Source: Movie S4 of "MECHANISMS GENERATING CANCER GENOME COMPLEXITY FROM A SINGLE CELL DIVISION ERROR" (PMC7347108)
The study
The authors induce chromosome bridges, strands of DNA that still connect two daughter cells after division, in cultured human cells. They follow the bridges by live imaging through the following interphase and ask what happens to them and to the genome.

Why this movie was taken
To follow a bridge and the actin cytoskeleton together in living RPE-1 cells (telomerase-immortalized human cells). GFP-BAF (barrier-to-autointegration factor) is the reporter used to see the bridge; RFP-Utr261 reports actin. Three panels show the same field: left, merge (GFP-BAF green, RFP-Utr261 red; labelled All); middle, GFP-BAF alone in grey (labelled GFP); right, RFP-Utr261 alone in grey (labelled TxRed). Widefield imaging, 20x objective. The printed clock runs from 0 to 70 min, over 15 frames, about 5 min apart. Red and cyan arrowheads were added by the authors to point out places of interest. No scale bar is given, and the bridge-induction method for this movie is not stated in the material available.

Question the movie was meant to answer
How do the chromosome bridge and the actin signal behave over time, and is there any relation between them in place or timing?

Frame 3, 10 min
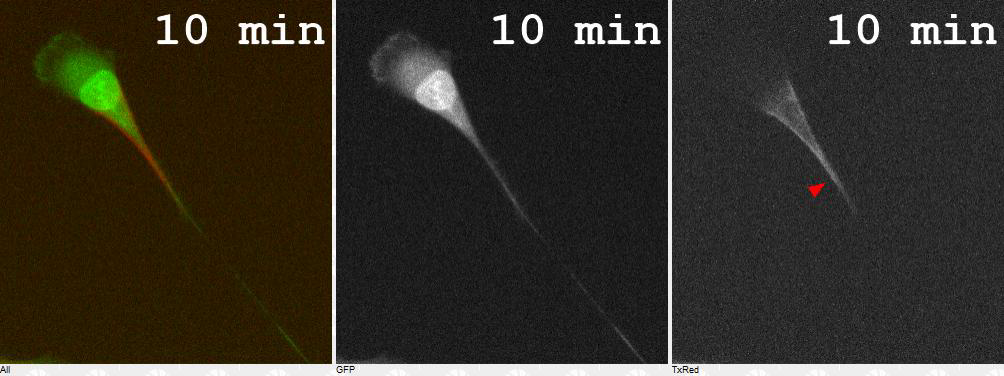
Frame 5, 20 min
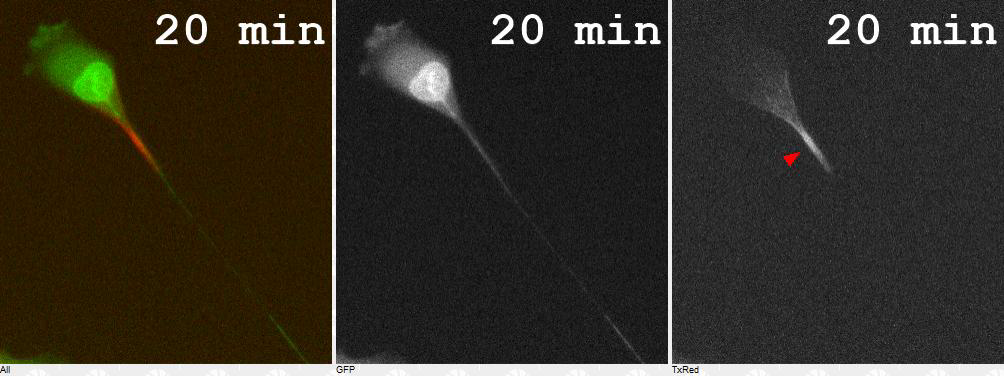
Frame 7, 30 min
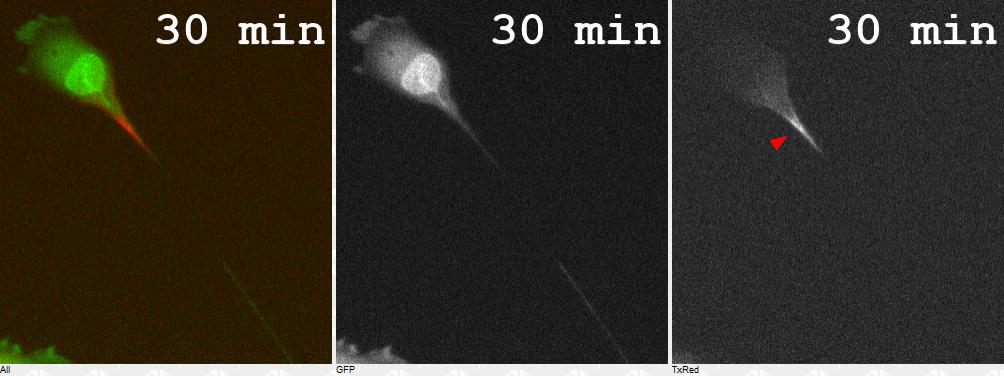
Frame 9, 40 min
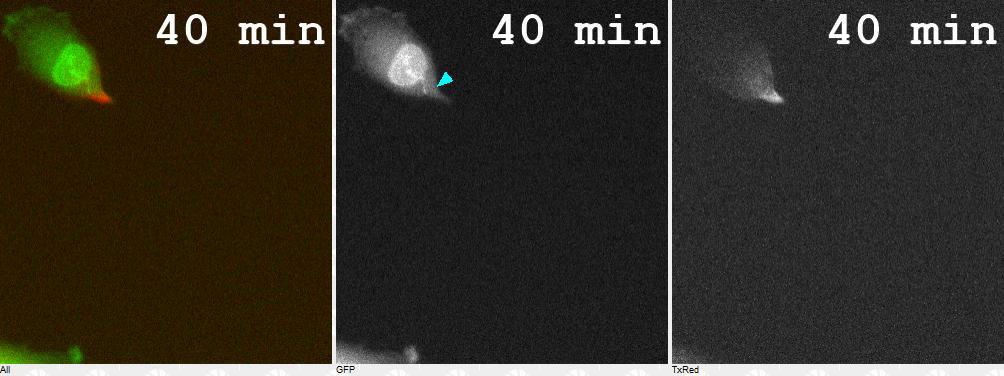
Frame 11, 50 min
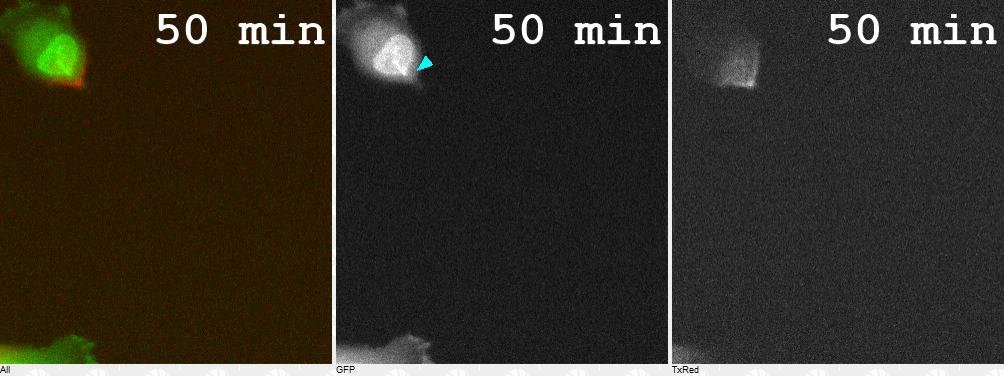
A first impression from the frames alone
One cycle of actin at the bridge base: it gathers before the break, outlasts it, and is not rebuilt in a later tail. Seen: RFP-Utr261 converges from the cell edges into one bundle (5-15 min), becomes compact and bright (20-30 min), persists as a wedge (40 min), and is diffuse by 60 min although a tapered tail re-forms. The first bridge gap is at 30 min. Inference: the bundle is a load-dependent contractile structure built where the bridge enters the cell, and it could help to break the bridge. Ordinary delayed rear retraction could give the same order of events, and myosin is not labelled.

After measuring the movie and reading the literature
Actin cable at bridge base: already reported
In the one cell shown, actin gathers into a tight cable where the DNA bridge enters the cell, is at full strength when the bridge breaks, and has dissolved 25 to 30 minutes later; the paper already reports this sequence from the same cell.

The tests that would decide cause cannot be run on this movie: it has one cell, no myosin label, no cut bridge and no bridge-free cell with a matched tail. What follows is sequence, not cause.

A human cell walks away from its sister while a thread of DNA still joins them. Actin collects in its trailing tail, where the thread enters the cell. The first reader's order of events is correct in this 1 of 1 cell. The brightest actin rises from about 90-100 grey levels at 0-10 min to 174 at 25 min, holds at 166-168 through 40 min and is 74 at 55 min. Very bright pixels go from 25 at 10 min to 188 at 25 min and to none from 55 min. Whole-cell actin signal is steady, so this is redistribution. Up to 15 min the tail gains actin; then its total declines while the bundle shortens and brightens. The gain is 1.9- to 3.4-fold by width threshold but only 1.4-fold in a fixed window, so its size is uncertain.

The bridge is continuous at 25 min and plainly open at 30 min, as the first reader said and one frame before the captioned 35 min. Fig. S5A uses this cell but leaves out the 30-min frame. Actin is at full strength before the break, so the authors' order stands. Two measurements go against a simple tie to DNA load: actin does not fall at the break but holds for 10-15 min, and the nucleus shows no recoil. The later tail has little actin but is about 4-6 times shorter, a weak control.

The explanation is the paper's own. It reports transient actin next to taut bridge segments in 30 of 30 cases, dissolving after breakage, with active myosin II and large adhesions in fixed cells; Latrunculin A abolishes breakage and ML7 delays it. These treatments act on whole cells and do not isolate the bundle. The three other movies opened have no actin channel, so I could not test repetition.

Untested is that bridge load builds this bundle and that the bundle broke this bridge. Rear-retraction biology is a partial rival, and the persistence after the break suits it. A later study finds actin at bridge bases protective in cytokinesis, at another stage.

Verdict: a real observation, already published from this very cell; only a one-frame timing correction is left as new.

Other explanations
1. Ordinary delayed rear retraction, with the bridge as bystander or only prolonging the tail (about 20% as a full account of the actin signal; likely as part of it). For: RhoA/ROCK-dependent rear actin and sudden rear retractions are known (PMC6863396, PMC11509677); the bundle outlasts the break and goes as the tail retracts; no recoil. Against: inhibitors and micropatterns show that actomyosin force and bridge extension matter for breakage, though not through this bundle specifically. No bridge-free matched control was found in what I read.
2. Geometry only, a thinning tail concentrating actin (under 5%). For: peak rises while the integral falls after 15 min; the gain in a fixed window is only 1.4-fold. Against: the gain and the RFP/GFP rise hold under all three thresholds.
3. Artefact (under 2%): whole-cell RFP is stable, the raw maximum reaches 255 in one frame only, a neighbour brightens as the bundle fades. Arrowhead masking removed 30, 9, 47 and 67 strip pixels at 5, 10, 30 and 35 min and none at 15-25 or 40 min, so the rise and plateau do not depend on it.
4. A protective actin patch of the cytokinesis type (under 5%): patches at bridge bases depend on LINC and RhoA, but here breakage follows compaction, and the paper's inhibitors reduce breakage.

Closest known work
Nearest: PMC7347108 (source, opened): same cell, same sequence and same conclusion. Left as new: only the one-frame timing correction and the per-frame curve, from one cell. Its text cites reference 29 for similar results; I could not identify or open it.
PMC12528419 (opened, passages): tension-sensitive LINC-RhoA signalling builds actin patches at bridge bases in cytokinesis. Same: site, tension, actin. Differs: patches protect the bridge, and RhoA, ROCK or LIMK inhibition increases breakage.
PMC12940321 (opened, passages): review of those patches.
PMC6863396 (opened, passages): RhoA/ROCK-dependent rear F-actin drives rear retraction in matrix; no bridges.
PMC11509677 (opened, passages): RPE1 cell rear, caveolae, sudden rear retractions attributed to contractility bursts; no bridges.

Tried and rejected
Bleaching (whole-cell RFP stable). Thickness alone (recruitment and RFP/GFP rise keep their direction under three thresholds, though their size varies). A sudden actin drop at breakage: absent. Nuclear recoil at breakage: not seen (8.9 px against 3.0-13.0 px; the mask partly leaves the frame at 65-70 min). The later tail as a matched control: rejected, about 4-6 times shorter. The lower-bridge GFP value at 35 min was discarded because an arrowhead lies on it. Fixed-window integrals beyond 40 px turn slightly negative late, when the tail has left the window, so they were used only up to 25 min.

